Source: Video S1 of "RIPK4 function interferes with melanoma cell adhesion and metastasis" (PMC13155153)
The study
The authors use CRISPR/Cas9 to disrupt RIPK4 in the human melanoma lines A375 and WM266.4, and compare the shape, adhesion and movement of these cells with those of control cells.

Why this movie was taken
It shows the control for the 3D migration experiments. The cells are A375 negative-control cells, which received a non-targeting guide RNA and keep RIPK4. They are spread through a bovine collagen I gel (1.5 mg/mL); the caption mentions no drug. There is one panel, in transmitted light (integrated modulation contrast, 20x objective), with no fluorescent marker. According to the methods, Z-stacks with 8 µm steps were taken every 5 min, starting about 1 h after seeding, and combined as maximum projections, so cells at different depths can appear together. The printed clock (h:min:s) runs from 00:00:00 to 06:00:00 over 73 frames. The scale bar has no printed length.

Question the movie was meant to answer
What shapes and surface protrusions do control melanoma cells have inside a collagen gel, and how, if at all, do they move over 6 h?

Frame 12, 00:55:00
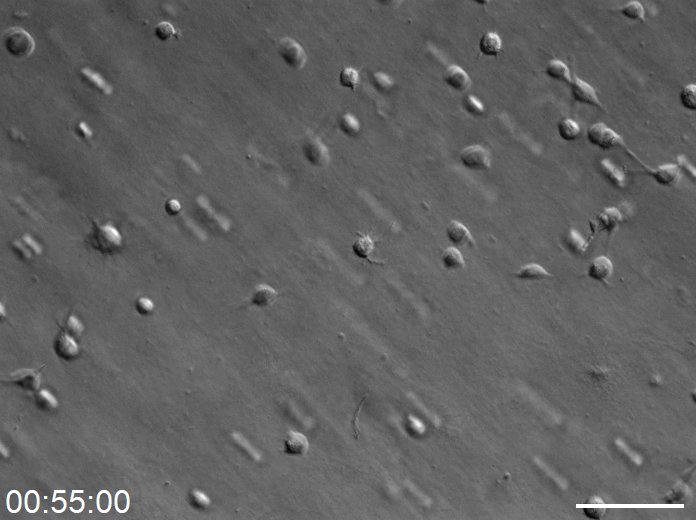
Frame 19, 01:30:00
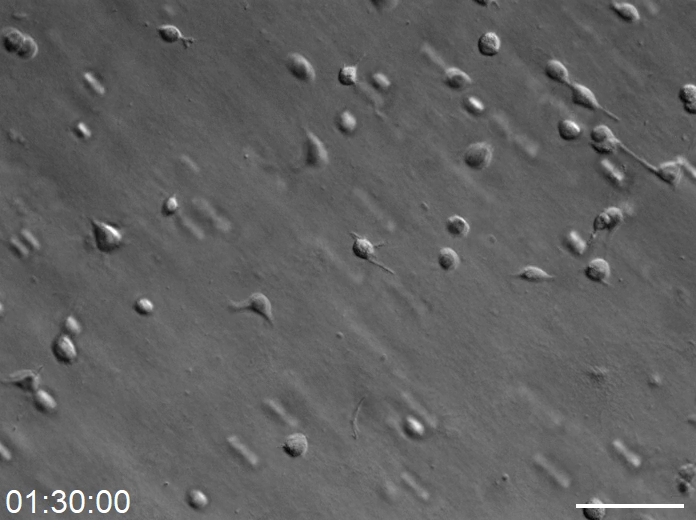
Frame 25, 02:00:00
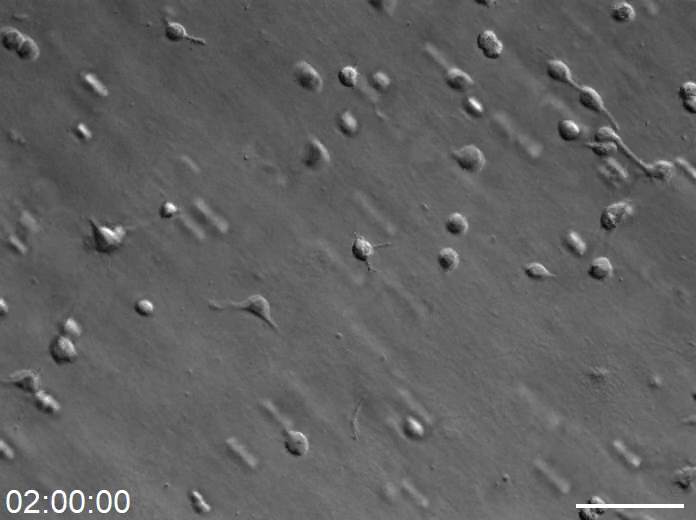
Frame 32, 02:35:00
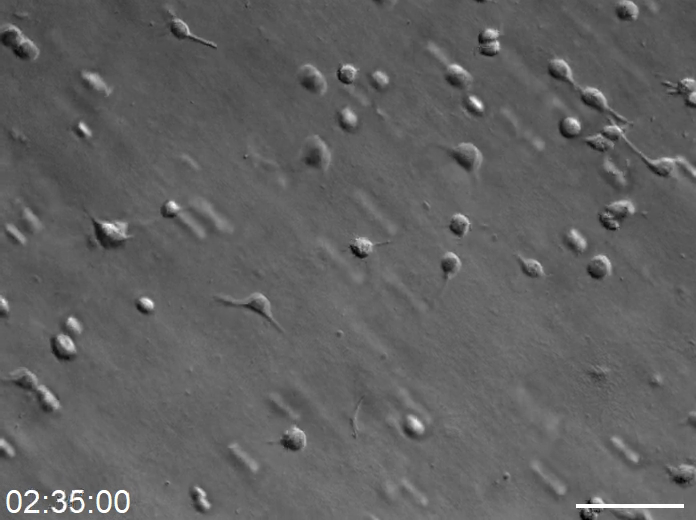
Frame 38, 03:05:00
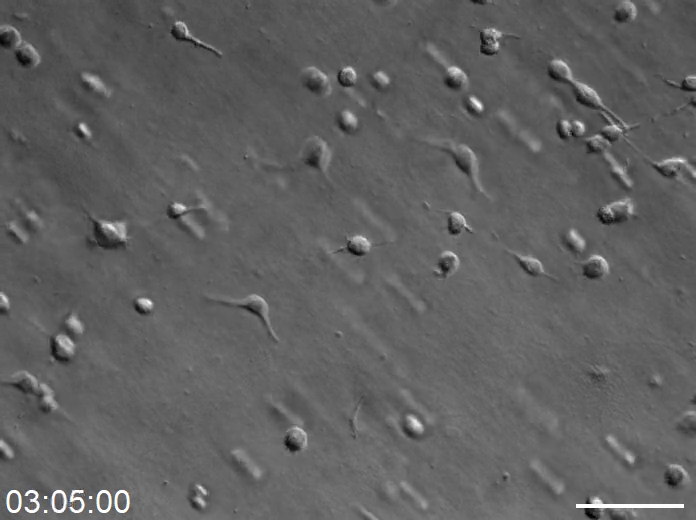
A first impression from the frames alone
A long-lived bridge disappears in the same 5 min interval in which its far cell rounds up and shifts away. Seen: the bridge is present by 00:45-00:50, thins from about 02:35, is still faintly visible at 04:20 and is gone at 04:25, when the far cell is no longer spindle-shaped but round and displaced from the daughters. Inference: a tensile anchor holding the cell stretched was released and the cell recoiled. The reverse order is also possible: the cell rounded for an internal reason and withdrew its process.

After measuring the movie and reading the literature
Stretched cell rounds as its thread disappears
In one melanoma cell in a collagen gel, a thread that had linked it to a neighbour for more than three hours disappeared in the same five-minute step in which the cell became round, but the movie cannot show which came first.

The tests that would decide the cause (cutting the thread, imaging every second, labelling collagen and both cells) could not be run, so the order of events stays open. What follows concerns one event in one of two movies.

The event is real. At the start, the cell at the right edge already extends a process towards a rounded mother cell. After that cell divides, the process reaches the daughters by about 00:45, and a thick bridge persists until about 02:50. The thick part then withdraws and leaves a thread. The bridge therefore most likely began as the far cell's own process, although contact with collagen or with a daughter's protrusion cannot be excluded.

The tip stays nearly still over frames 39-46, then creeps back about 2.2 µm by frame 53. In the next 5 min it jumps about 5.6 µm, the body becomes round, and the thread is gone to the eye. No global jolt explains this. The thread is near background in its last half hour, so its exact end is less certain than the jump.

Evidence for released tension is weak. The upper daughter moves 0.6-0.7 µm away, the largest such shift of 37 intervals, but similar shifts occur twice without a bridge loss. Some regions on the two sides move outward, yet the debris and gap block nearest the thread show no clear recoil. The upper cell's own process was failing at the same time and might have pulled the daughter. Against breakage as the trigger, the tip retreat, and an aspect ratio measured with an imperfect mask, show shortening before the loss.

Rounding needs no bridge. Three cells picked by eye, two in S1 and one in S2, withdrew processes and rounded without a visible bridge at the withdrawing tip; two of them made steps of about 11-13 px in 5 min, close to the focal jump. Mitosis is less likely, because the focal cell does not divide in the remaining 95 min and begins to spread again, but one knockout cell stayed round for over two hours before dividing.

I favour, at about even odds, release of a stretched remnant from an already withdrawing cell. The parts of the paper seen do not describe the event; the images of Figs S4a and S5a were not seen. Sudden adhesion failure with recoil in fibrous matrices and rounding after partial loss of adhesion are known. What remains new is one possible instance with a neighbouring cell at or near the anchor.

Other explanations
1. Active withdrawal and rounding, the thread being merely absorbed or pulled loose: about 0.35. For: tip retreat and a falling aspect ratio before the loss, which partly meets the first reader's own refutation test. 3 unbridged cells withdrew and rounded: S1 at about (460,235), whose tip moved about 11-13 px between frames 3 and 4; S1 near (260,300), frames 44-50; S2 at about (491,160), steps of 2, 9, 11, 5, 4, 5 and 3 px over frames 6-13. Against: the outward shift of the daughter, if real.
2. Mitotic rounding: about 0.1. For: smooth round cell; 1 premitotic control cell lost its processes at frames 9-13 and was cleaving by 25. Against: no division in the remaining 95 min, and the edge spreads again at frames 70-73. Not excluded: 1 S2 cell stayed round from at least frame 28 to 54 before dividing.
3. Focus or plane change: about 0.05. The supplement says the movies show one slice, so the thread could leave the plane; this does not explain the rounding and shift of the far cell while neighbours stay in focus.
4. Tunnelling nanotube: not testable without a membrane or cytoplasm label; this concerns what the thread is, so it carries no separate share.

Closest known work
Nearest: PMC6414652 (opened in passages). Cells in deformable fibre matrices, and 3T3 cells in 1 mg/mL collagen, hold still, then apparent rear adhesion failure gives sudden matrix recoil and rapid translocation. Same: long stretch, then a sudden body shift. Differs: melanoma cell, attachment at or near another cell, rounding instead of migration, no labelled matrix, recoil unproven here. Left as new: only one instance with a neighbouring cell at or near the anchor.
PMC10165398 (opened in passages): partial loss of adhesion triggers actomyosin-dependent rounding of interphase HeLa cells over about 15 min, with retraction fibres. Differs: enzymatic detachment from a 2D surface.
PMC4643399 (opened in passages): in pliable 3D collagen, adhesions retract and uncouple when contractility exceeds their hold.
PMC10881163 (abstract only): fibroblasts make abrupt retractions of a narrow trailing edge.
PMC7226329 (abstract only): reviews tunnelling nanotubes and tumour microtubes; nothing here shows that this thread is one.

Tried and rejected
An automatic search for sudden length losses was dominated by objects merging and splitting, so no event rate can be given. The first segmentation of the far cell was contaminated by halo and neighbour and failed at frame 9 and frames 11-34; a tighter mask was used. Some null lines for bridge contrast crossed cells; the median null (about 6) is as high as the thread at frames 48-53. Global jolt, drift and splicing were rejected as causes. One displacement script failed and was rewritten. The upper cell's process to the same daughter thinned and beaded over frames 51-57; a shared cause was not tested.

